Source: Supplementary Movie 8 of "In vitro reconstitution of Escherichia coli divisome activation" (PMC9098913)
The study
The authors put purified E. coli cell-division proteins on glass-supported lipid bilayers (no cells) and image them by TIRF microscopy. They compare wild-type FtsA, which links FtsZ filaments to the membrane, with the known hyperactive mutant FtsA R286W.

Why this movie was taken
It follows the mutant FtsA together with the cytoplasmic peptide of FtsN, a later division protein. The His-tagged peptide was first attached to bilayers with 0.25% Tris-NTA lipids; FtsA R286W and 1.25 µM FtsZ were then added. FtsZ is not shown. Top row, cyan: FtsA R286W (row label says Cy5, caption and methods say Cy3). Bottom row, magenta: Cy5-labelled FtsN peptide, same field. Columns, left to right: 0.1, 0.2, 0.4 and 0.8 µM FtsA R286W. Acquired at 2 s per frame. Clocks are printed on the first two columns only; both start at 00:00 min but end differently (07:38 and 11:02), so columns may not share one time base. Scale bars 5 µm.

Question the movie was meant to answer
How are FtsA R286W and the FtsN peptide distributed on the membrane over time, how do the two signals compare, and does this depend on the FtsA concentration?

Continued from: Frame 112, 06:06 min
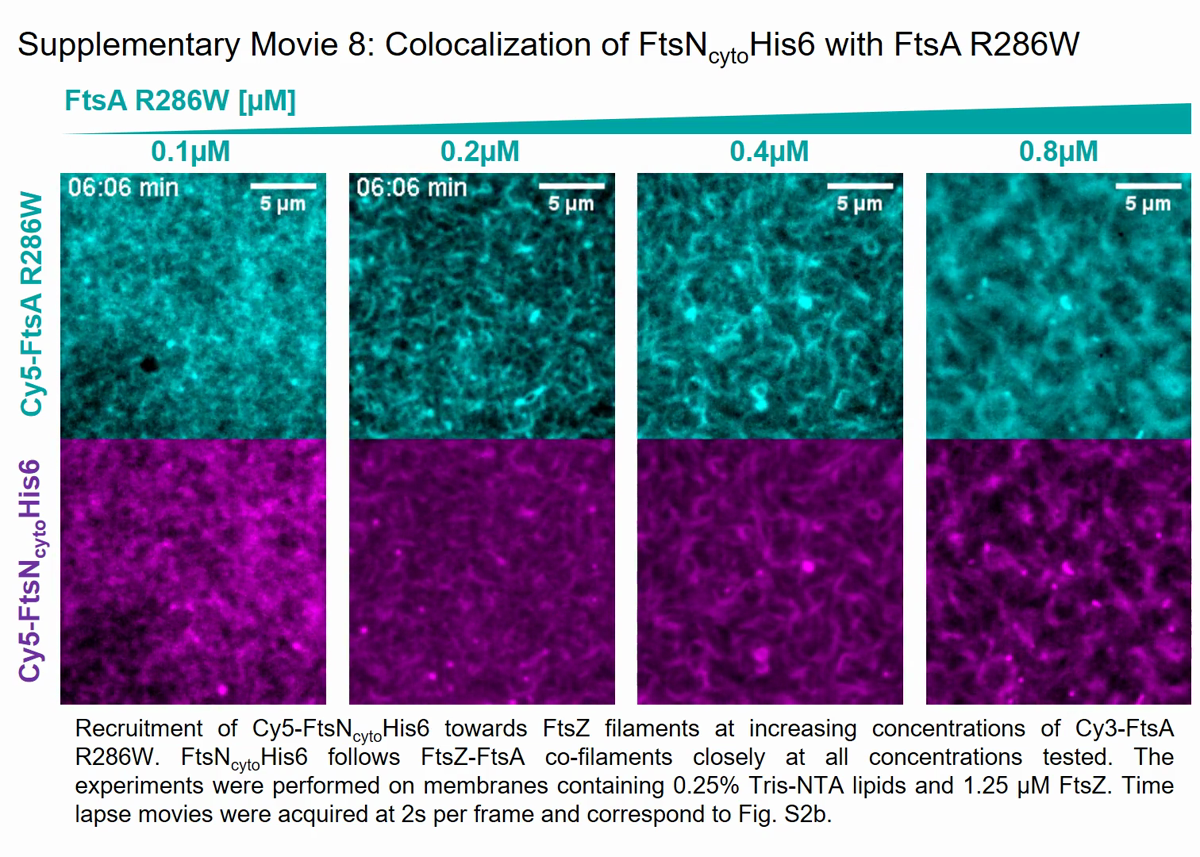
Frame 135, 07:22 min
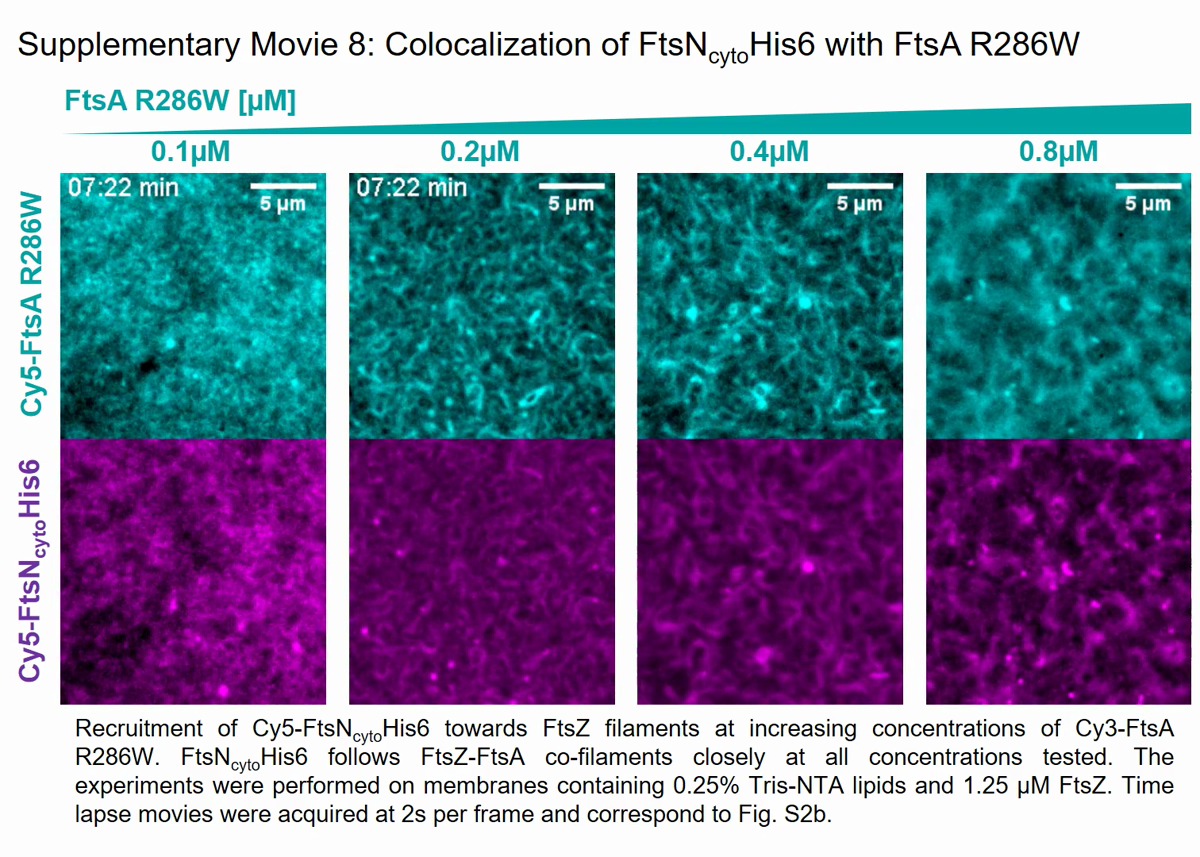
FtsA R286W filaments keep turning over without further coarsening, and at 0.8 µM they curl into smaller loops. At 0.2 µM, FtsA strands become shorter and more curved, with several bright arcs and nearly closed loops. Intrinsically curved FtsZ filaments would do this, but FtsZ is unseen. The brightest elongated loop is a different thing: it has kept its place since the network appeared and overlies a cluster from 00:00, so it is probably a coated deposit. Peptide follows the fine FtsA pattern there, though over a high background.

At 0.8 µM, the broad FtsA ring has dissolved into smaller arcs and rings, so it was transient. The FtsN peptide also becomes more curled, and one new curl overlaps an FtsA ring, while their shared compact patch persists. At 0.4 µM, one bright node and the compact loop stay put in both signals. A second FtsA node, about as bright as the first, is enriched in peptide too, but less than half as strongly, so FtsA density alone does not set peptide enrichment.

At 0.1 µM, both proteins thin by several per cent over the same central area, which local loss of co-filaments, membrane or focus changes could produce.

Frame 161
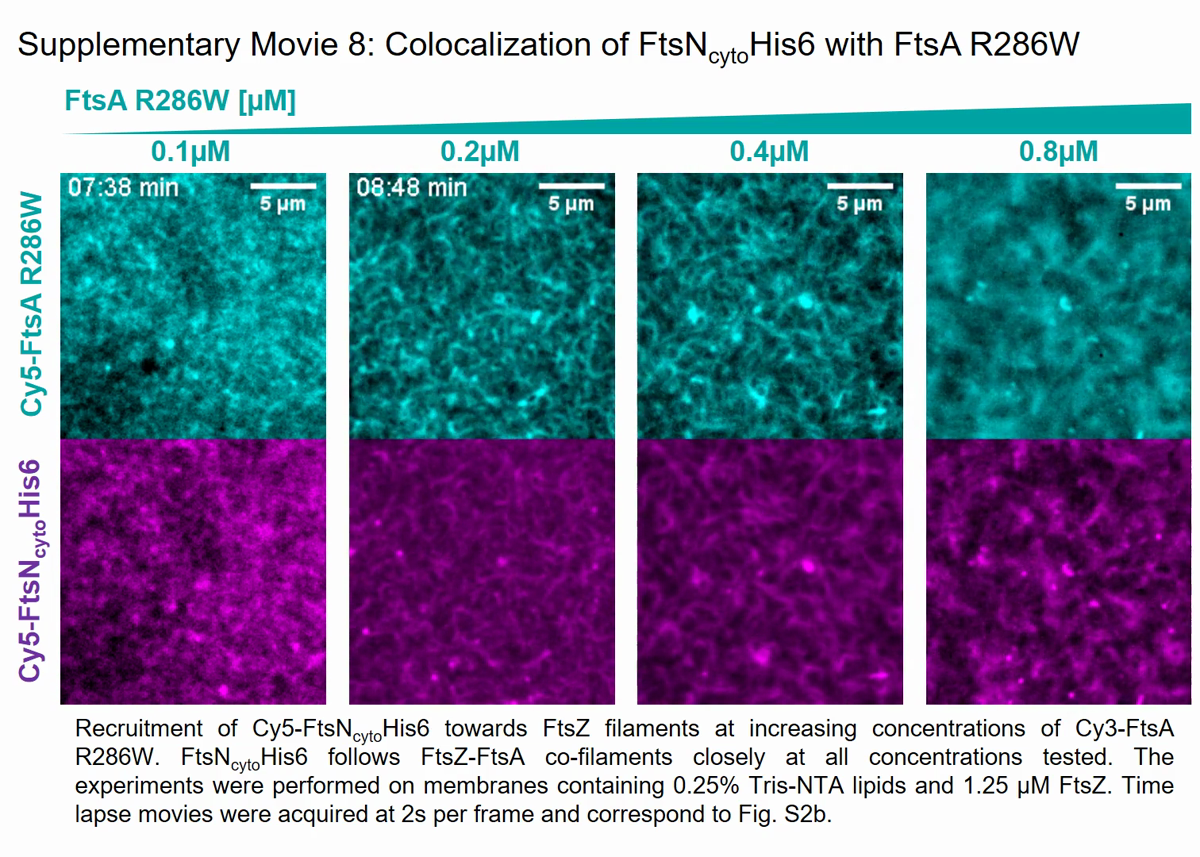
FtsA R286W filaments at 0.2 µM straighten and lengthen as transient arcs and loops are replaced, so the curling was a passing state rather than a trend. The bright elongated loop narrows to a slit by 08:30 but stays in place, as a coated deposit would, while longer strands fill the field. Filament turnover and bundling would do this. The FtsN peptide follows a set of parallel FtsA strands around 08:04, an unusually clear example of a match that holds across this whole field.

At 0.4 µM, a feathery array of FtsA strands forms with matching peptide strands, while the main nodes stay put and the compact loop becomes less distinct. At 0.8 µM, FtsA bands lose contrast to their lowest level and their rings fade, but the peptide keeps distinct strands and the shared patch. FtsA collecting between bundles could explain this, but the peptide strands stay narrow, so the FtsA channel slipping out of focus is at least as likely.

The 0.1 µM recording stops at 07:38, so its later stillness is not biological.

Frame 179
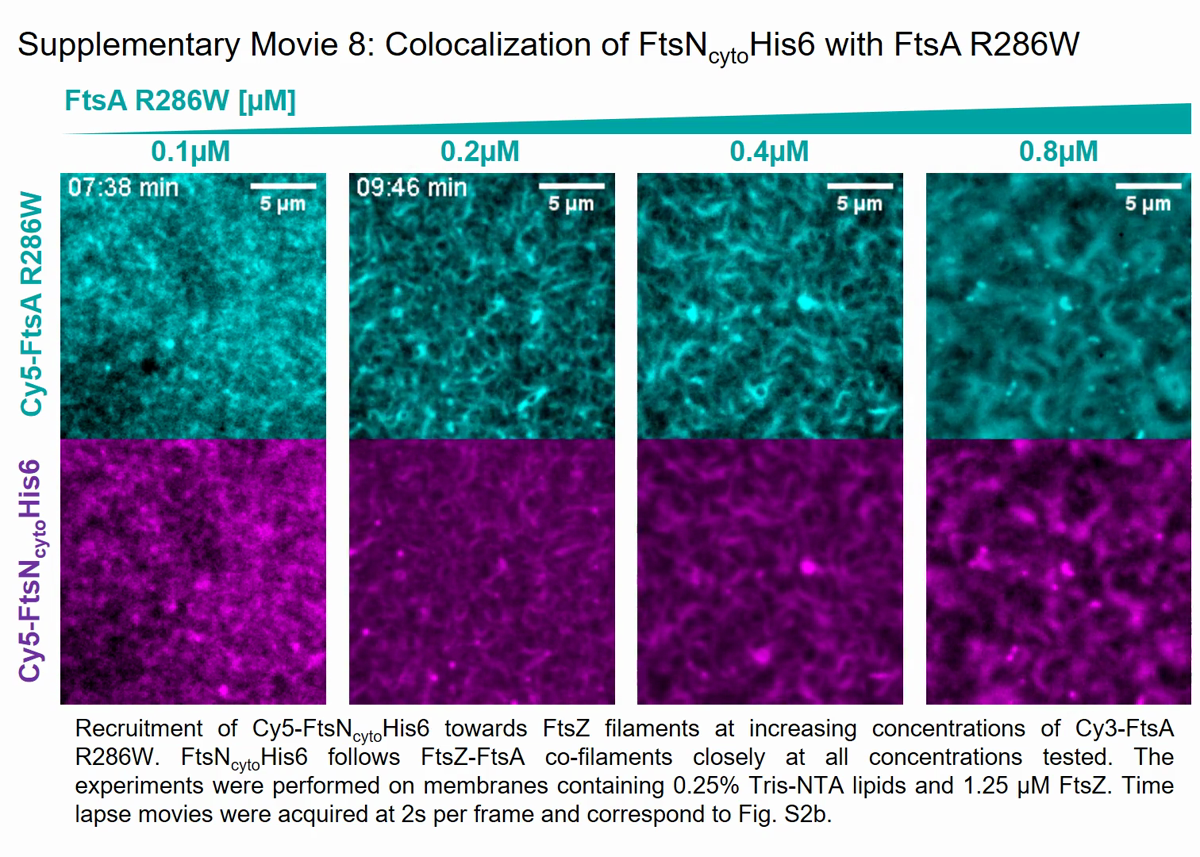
FtsA R286W filaments keep turning over, with the FtsN peptide redistributing alongside them. At 0.2 µM, the FtsA mesh breaks into shorter, more separate strands with darker gaps, so the lengthening seen at 08:48 was also passing. Filament shortening or realignment could do this. A few straighter strands appear briefly in both signals around 09:16 to 09:26.

At 0.4 µM, the feathery FtsA array gives way to shorter, wavy arcs and the peptide pattern changes with it. The compact loop regains an open centre and stays enriched in peptide, so it has not dissolved. The main shared node persists, while the second FtsA node keeps a weaker peptide match.

At 0.8 µM, FtsA bands regain contrast within about 15 s, just after 08:50, as the haze between them drops, and at the same moment the peptide strands turn broader. Biology would not sharpen one protein and blur its partner in place, so the focus moved in favour of the FtsA channel. The earlier filling of FtsA gaps was therefore largely haze. Even with FtsA sharper, its bands stay thicker than at 01:42, so their bundling is real. The shared patch remains, probably a long-lived assembly.

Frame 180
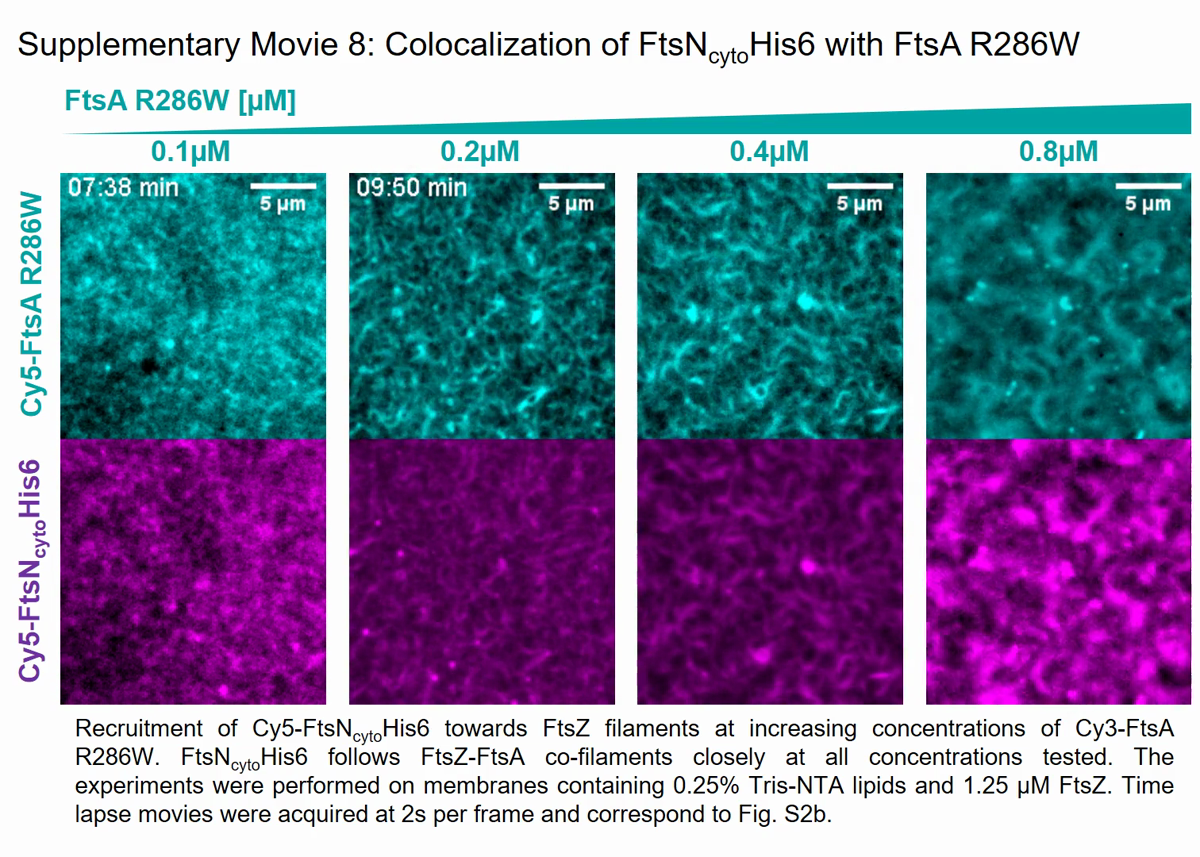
At 0.8 µM, FtsA R286W keeps almost the same bands, while the FtsN peptide signal rises steeply across the whole field within 4 s. The peptide's existing patches and the gaps between them brighten together in place, so this is not redistribution onto filaments. Fresh peptide binding to free Tris-NTA sites could raise the total, but none is described as being added now, and FtsA does not change to provide new binding sites. A jump in illumination, exposure or display scaling is likelier, so I would not read it as a burst of recruitment.

The brighter pattern does make the spatial match easier to judge: a C-shaped FtsA arc, the bright patch beside it and an adjacent dark gap all have peptide counterparts, which supports FtsA still holding the peptide.

At 0.2 and 0.4 µM, strands shift only slightly and the main 0.4 µM node persists in both signals, as expected for slow remodelling over 4 s.

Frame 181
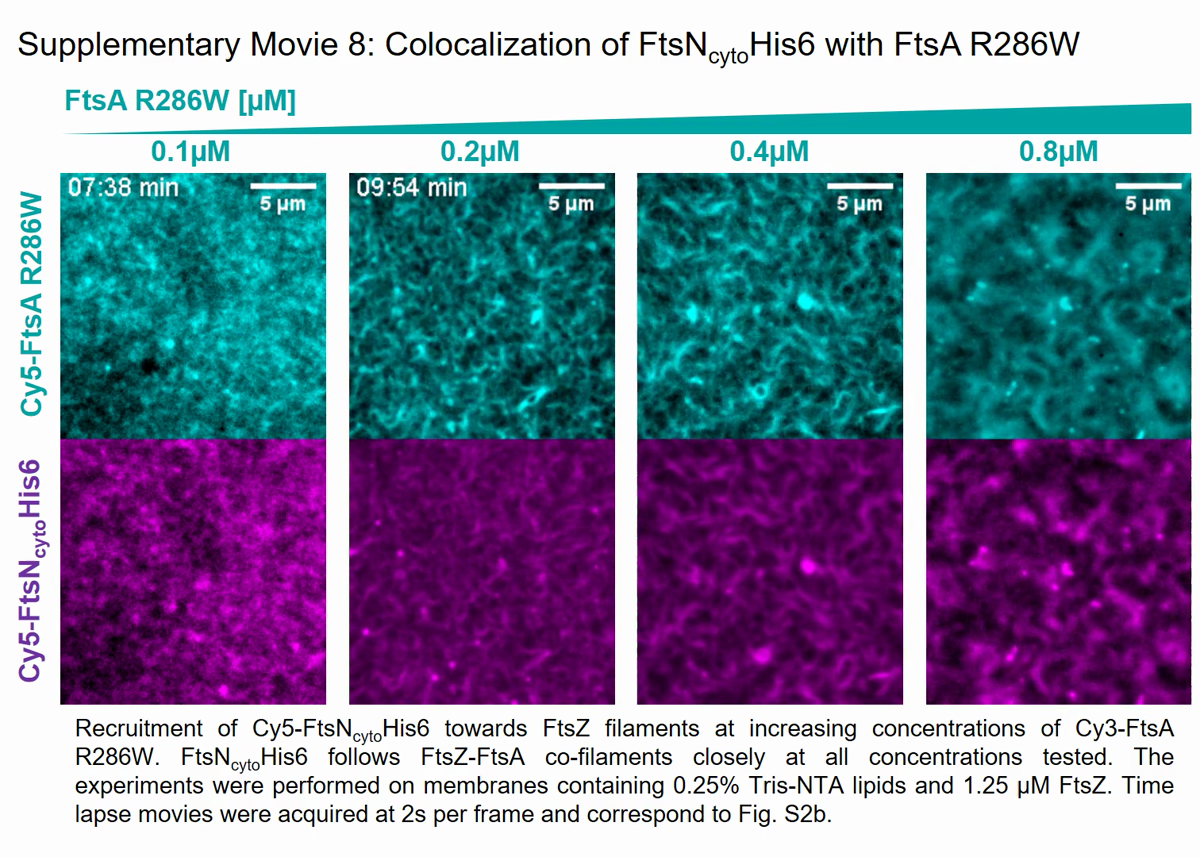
At 0.8 µM, the FtsN peptide returns to exactly its former level by 09:54, both on strands and between them, while the FtsA R286W bands barely change. Peptide binding everywhere and then leaving completely within a few seconds is implausible, so the reversal shows a brief illumination, exposure or display disturbance rather than recruitment. Its strands are as sharp as they were during the jump and before it, so blur did not contribute. The blobs only looked broad because they were bright.

The peptide copies fine FtsA features there as well as before: the C-shaped arc, a paired-spot streak beside it and the persistent compact patch. This supports FtsA holding the peptide on bundles and in compact assemblies, although the small spots could be co-aggregates.

At 0.4 µM, a narrow hairpin-like FtsA loop and a nearby straight strand both have peptide counterparts, while the shared node stays put. At 0.2 µM, FtsA strands shift slightly over a nearly unchanged peptide layer, consistent with continuing turnover.

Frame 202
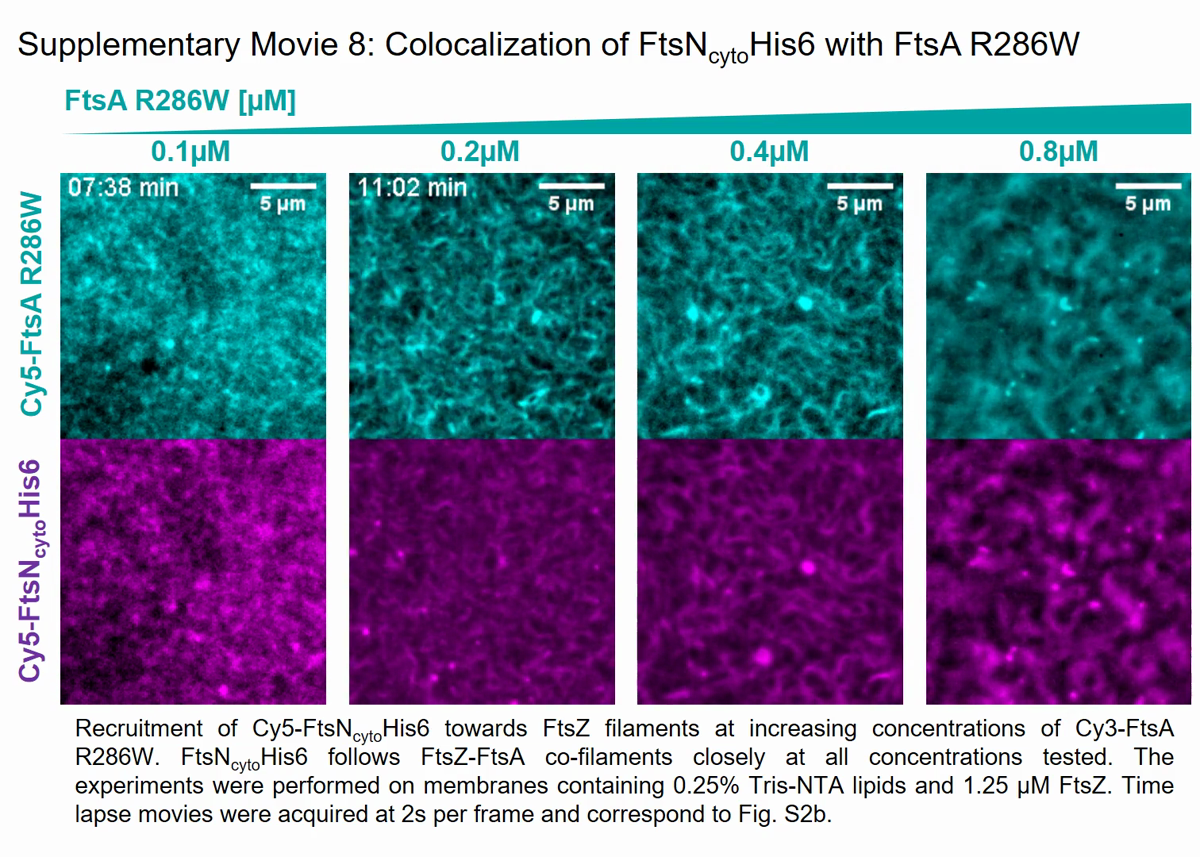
FtsA R286W networks are still turning over when each recording ends, with the FtsN peptide rearranging alongside them. The 0.4 µM recording stops near 10:42, so only 0.2 and 0.8 µM are followed to 11:02. At 0.4 µM, the hairpin-like FtsA loop is lost and longer wavy strands give way to finer, more crowded arcs, as filament turnover and realignment would produce. The shared node and the open-centred FtsA loop stay put with peptide enriched at both, and the second FtsA node with less.

At 0.8 µM, bands reshape into new arcs and partial rings and the peptide curls too, though not every bright peptide spot has an FtsA partner. At 0.2 µM, FtsA strands rearrange over faint peptide strands and fixed spots.

Overall, FtsA R286W probably holds the peptide reversibly on co-filaments at all doses, as the caption says. The fine patterns match closely throughout (correlation near 0.8 at 0.1 µM and about 0.85 to 0.9 above), and they change together. What differs with dose is mesh size, how long the pattern lasts, and how far peptide strands stand above background. Unknown display scaling prevents judging how much peptide binds at each dose.

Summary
FtsA R286W anchors FtsZ filaments to the bilayer, and the lipid-tethered FtsN peptide can diffuse along the membrane until FtsA holds it. At 00:00 no network is present, and the companion movie with labelled FtsZ suggests that FtsA and FtsZ have not yet been added. The clusters seen then are probably deposits. From about 00:06 to 00:48 the membranes lose focus amid glare, probably during protein addition, which hides when assembly began. By 00:46, FtsA forms meshes at 0.2, 0.4 and 0.8 µM and the peptide already follows them. By 00:58, a finer texture is shared at 0.1 µM too. The networks then renew themselves until each recording ends (07:38 at 0.1 µM, about 10:42 at 0.4 µM, 11:02 at 0.2 and 0.8 µM). Mesh size stays roughly constant at 0.2 and 0.4 µM, while strands at 0.8 µM thicken until about 06:00, probably by bundling. New FtsA signal tends to appear farther along, by about 40 nm/s, which fits FtsZ treadmilling, though FtsZ is unseen and no single strand was followed.

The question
Largely answered. Once assembled, the peptide follows the FtsA pattern at every dose, with fine-pattern correlation of about 0.78, 0.86, 0.91 and 0.88 from 0.1 to 0.8 µM. The match survives removal of everything stationary and largely vanishes when one signal is taken from another time, so uneven membrane or light does not explain it. Dose changes other things. At 0.1 µM the texture is fine and few strands are resolved. At 0.2 µM peptide strands are faint over a high background. The pattern lasts longer with more FtsA. Unknown display scaling prevents comparing the amount bound. The companion wild-type movies act as a control: at 0.4 and 0.8 µM wild-type FtsA, FtsZ still forms a network but the peptide follows it poorly, so the peptide does not simply copy FtsZ. A control lacking FtsA, or with a peptide that cannot bind it, is still missing from what was examined.

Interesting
1. The 0.4 µM FtsA nodes and the bright 0.2 µM loop are the clusters of 00:00. The 0.4 µM ones return in the same arrangement, shifted together by about 1.4 µm. Two nodes equally rich in FtsA differ more than twofold in peptide, so access to FtsA or composition may differ. I am sure of their persistence, unsure of their nature. A lipid dye, and images before and after adding FtsA, would test this.

2. The FtsA pattern keeps about a third of its likeness after 30 s at 0.1 µM but four fifths at 0.8 µM, and the peptide ages alike. More FtsA may bundle filaments or hold them longer. FtsN tail also drives R286W into double filaments in other work [PMC7613929]. Confidence in the trend is good, in the cause low. Labelled FtsZ with photobleaching recovery, with and without peptide, would test it.

3. At 0.8 µM the peptide signal rises by about 70% from 00:56 to the end, on strands and gaps alike, while FtsA falls by about a fifth. Slow peptide loading onto Tris-NTA lipids would do this, but so would changing illumination or focus; a one-frame jump at 09:50 shows that the signal is not perfectly stable. Confidence is low. A reference dye on the lipid, and washing free peptide away first, would test it.

